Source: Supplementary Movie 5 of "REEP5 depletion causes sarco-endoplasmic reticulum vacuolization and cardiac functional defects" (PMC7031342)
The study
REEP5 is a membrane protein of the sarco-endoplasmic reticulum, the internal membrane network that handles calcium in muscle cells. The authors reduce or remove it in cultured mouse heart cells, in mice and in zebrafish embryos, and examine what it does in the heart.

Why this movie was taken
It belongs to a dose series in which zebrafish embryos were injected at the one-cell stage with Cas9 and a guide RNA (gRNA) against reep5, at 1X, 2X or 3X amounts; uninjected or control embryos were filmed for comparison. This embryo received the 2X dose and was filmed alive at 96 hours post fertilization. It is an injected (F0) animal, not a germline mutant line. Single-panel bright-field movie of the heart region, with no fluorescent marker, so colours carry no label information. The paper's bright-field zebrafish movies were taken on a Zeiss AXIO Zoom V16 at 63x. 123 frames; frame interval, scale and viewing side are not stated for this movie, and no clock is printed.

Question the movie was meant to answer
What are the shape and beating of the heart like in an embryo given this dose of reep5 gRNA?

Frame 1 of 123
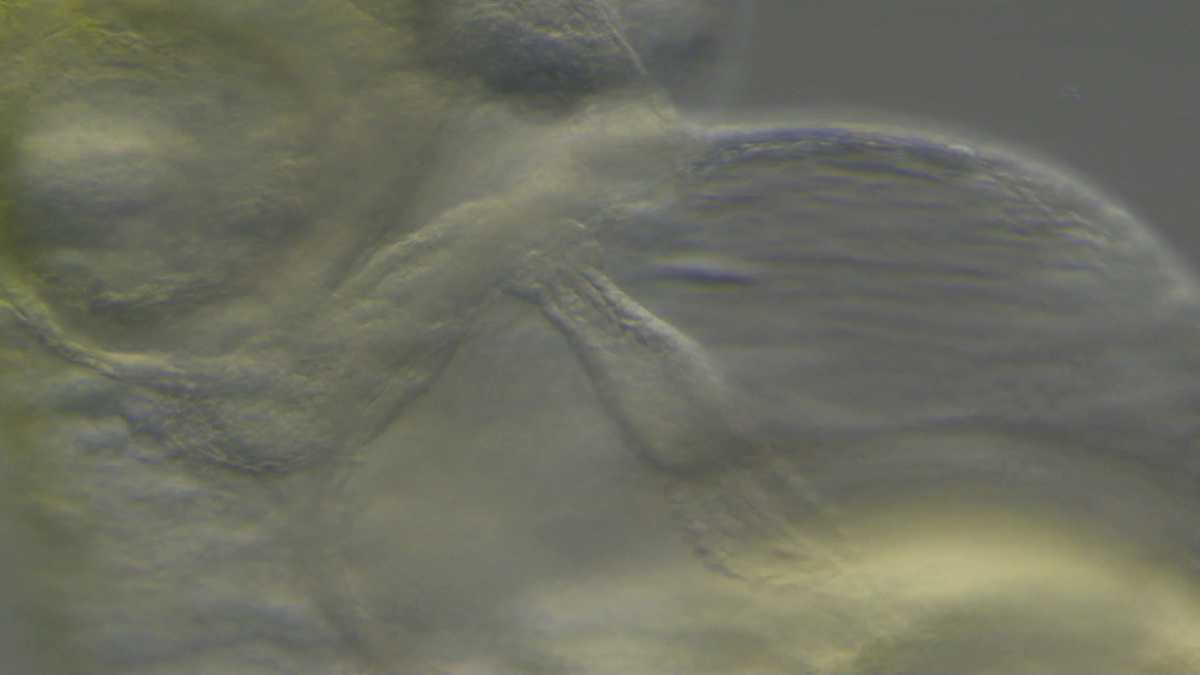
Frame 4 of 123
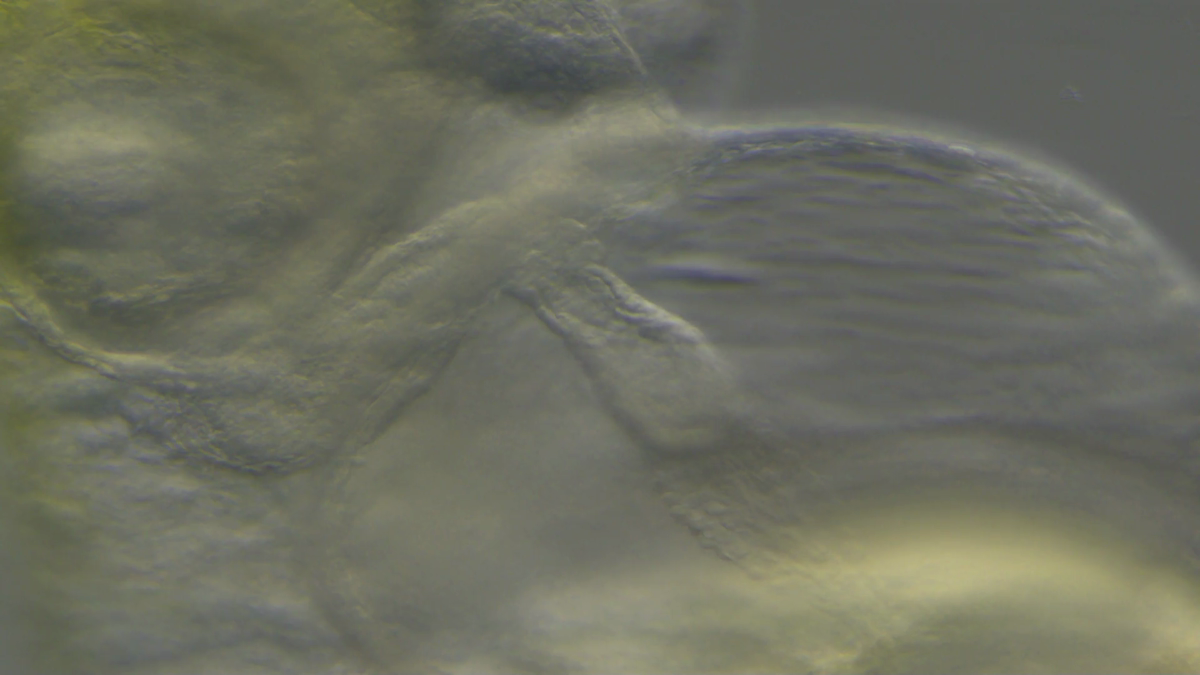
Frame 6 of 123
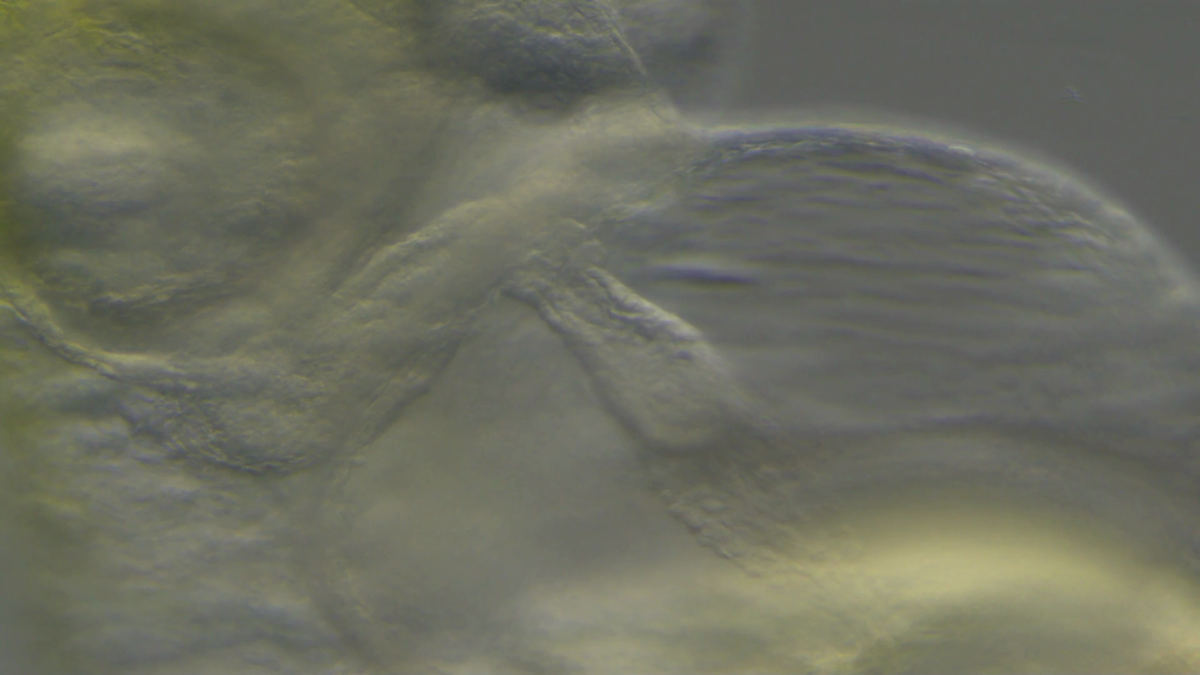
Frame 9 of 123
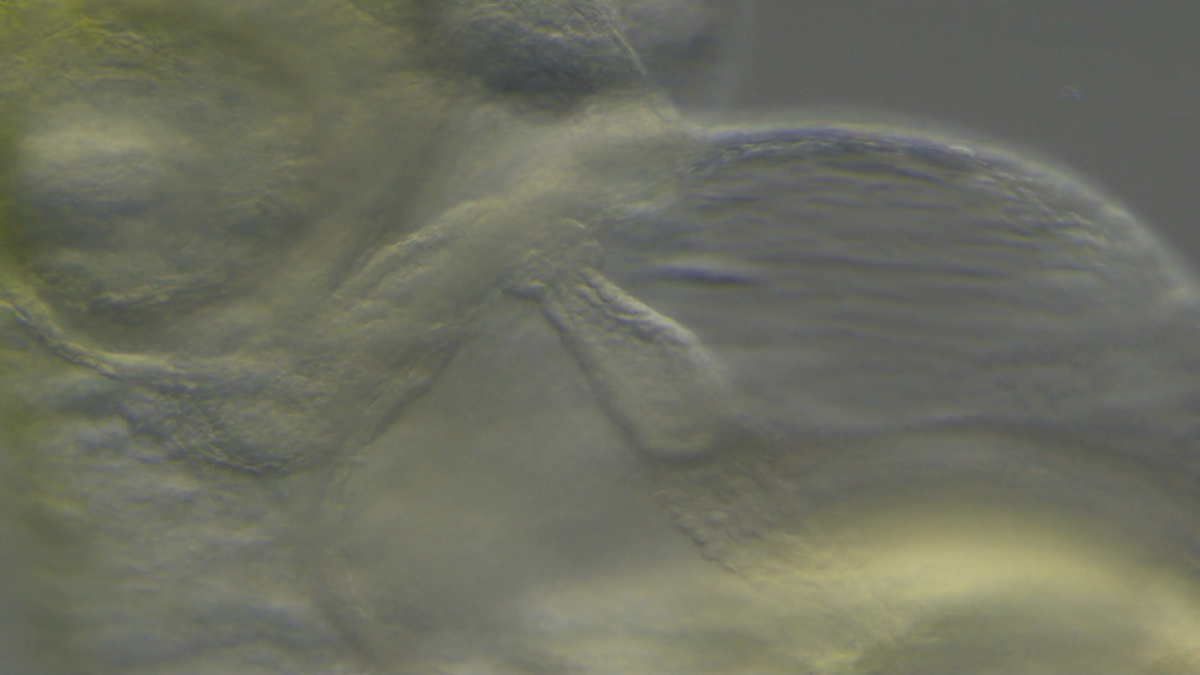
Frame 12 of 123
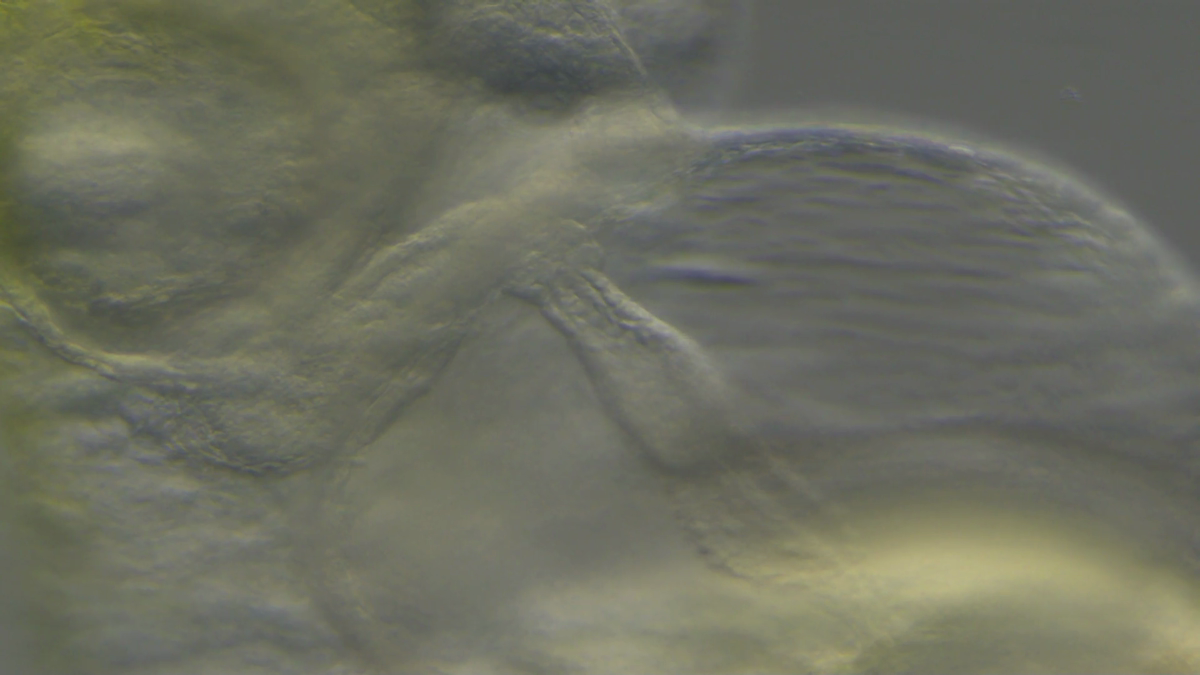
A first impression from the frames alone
The active phase may be assigned backwards: the brief narrow, long state could be a ventricular squeeze and the long plateau could be rest. Frames: the kymograph shows a broad plateau (tube short, segment wide, inflow edge scalloped) and only a brief trough (tube long, segment narrow) in every cycle. My notes read the plateau as sustained atrial contraction. Inference: the heart is tethered between yolk and head, so two segments act in series and shortening of either can stretch the other. If the plateau is rest, the brief narrowing and lengthening would be circumferential contraction of the presumed ventricle starting at its head end. The crumpled inflow edge would then be slack wall rather than contracted muscle. Against this, outline area hardly changes, the shortening stroke looks faster than the lengthening, the inflow edge seems to change first, and the authors report no ventricular contraction. The choice decides whether this heart has a silent ventricle with slow atrial relaxation or a ventricle activated in reverse.

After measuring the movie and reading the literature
The brief stroke is probably the atrium shortening
In one unlooped zebrafish heart, the atrium's visible wall shrinks only during the brief stroke of each beat and looks at rest in the long pause, but the movie cannot show which chamber is electrically active or why the ventricle narrows slowly from its head end.

No test of electrical or calcium activity is possible in this bright-field movie, so which chamber is active can only be inferred. The first reader proposed that the brief, long, narrow state is a ventricular squeeze and the long plateau is rest.

The motion is real and regular, with a period of 10.84 frames against still background. Its description needs correcting: the head end of the ventricle is wide for a third of the cycle and the region near the shoulder for about 0.7. Narrowing begins at the head end and reaches mid-ventricle 3.5 frames later in 12 of 12 detected crossings; the movie holds about 11 beats, so a crossing may be counted twice. At constant fractions of length the head end is still first, but the order below it is not monotonic.

The useful test was the atrium. Among 48 retained of 113 tracked points, projected wall area is constant through the plateau and drops to 0.87 in the brief stroke; single frames agree in 10 of 10 cycles with a brief-phase frame, although that check is seeded by the averaged tracks. This supports the plateau being atrial rest and the brief state being active. It favours the atrium as the actor, because its transverse size does not grow, and because 94% of head-end narrowing and 63-65% lower down precede the stroke.

Several measurements do not fit neatly. Ventricular volume is lowest in the same brief state, falls while the atrium starts to shrink, and recovers partly alongside atrial re-expansion. About a third of narrowing below the head end lies within the stroke. No yolk-to-head order of atrial onset was found, and the yolk end is not pulled headward. The atrium also changes focus during the stroke. I therefore put atrial contraction with a passive ventricle at 47%, and a ventricular squeeze in the brief state at 17%.

Fig. 7g looks like this embryo mirrored, and Fig. 7h already plots brief atrial minima with a nearly flat ventricle. The trace is not tied to this movie in print, and its faint ventricular rise disagrees with my area minimum. Beating atria with noncontractile ventricles are a known class of phenotype, and calcium imaging showed silent ventricle mutants fail to conduct across the ventricle.

What is left is the slow, head-first narrowing, seen in one embryo. Elastic recoil or a feeble reversed contraction could cause it (18% for the latter). No second 2X heart was available, and absence in controls was not tested.

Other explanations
Probabilities are mutually exclusive with the 47% above.
1. Atrial stroke plus a weak, slow reversed ventricular contraction earlier in the cycle (18%). For: head-end narrowing first, 12 of 12 crossings; the head end narrows (about 24 points) and shortens (about 10 points) together at phase 0.3-0.57; the middle widens about 2 px as it does so and a lengthening step follows. Against: elastic recoil of a distended outflow end predicts much the same; the authors saw no ventricular contraction.
2. Brief state = ventricular squeeze, as the finding says (17%). For: ventricular width and volume are minimal then, and a third of the narrowing below the head end falls inside the stroke. Against: most narrowing is earlier, and the atrium loses area without widening.
3. Apparent atrial area loss from roll or defocus, leaving the active chamber unknown (10%). For: texture changes abruptly at phase 0.9. Against: the change reverses and repeats in 10 of 10 cycles, though a repeated roll would too.
4. Plateau = sustained atrial contraction (8%). For: widening and shortening are the fast stroke. Against: tracked atrial area is at its largest in the plateau.
Stage movement or duplicate frames do not explain it.

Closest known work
Nearest: PMC7031342 (source, opened). Same: 2X embryo, brief atrial contractions plotted, ventricle nearly flat. Left as new: only the order and timing of the slow ventricular narrowing.
PMC2430899 (opened, passages): noncontractile-ventricle zebrafish mutants; silent ventricle hearts fail to conduct across the ventricle. Same: a noncontractile ventricle. Differs: calcium imaged, different gene, passages give no wall-motion order.
PMC2773122 (not opened, abstract): reversing atrium-ventricle flow before valves form; a possible route for passive emptying.
PMC7278519 (opened, passages): authors' commentary; nothing on this motion.

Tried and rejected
Fixed-position kymographs mix stretch of a tapering tube with narrowing; rechecked at constant fractions of length, where the head end (0.1) still falls first at phase 0.54, but the order below it is not monotonic (0.84, 0.86, 0.70). Edges below s=150 px were noisy (residual 2-4 px) and replaced by an assumed cap. Dense flow did not close perfectly in the atrium, so points were tracked; 65 of 113 were discarded for poor closure. Atrial onset order: none found. Rates in other movies: weak spectral peaks and, in Movies 1 and 3, many repeated frames, so not compared. Literature searches: 5, none found this wall-motion order; searches match titles and abstracts only.

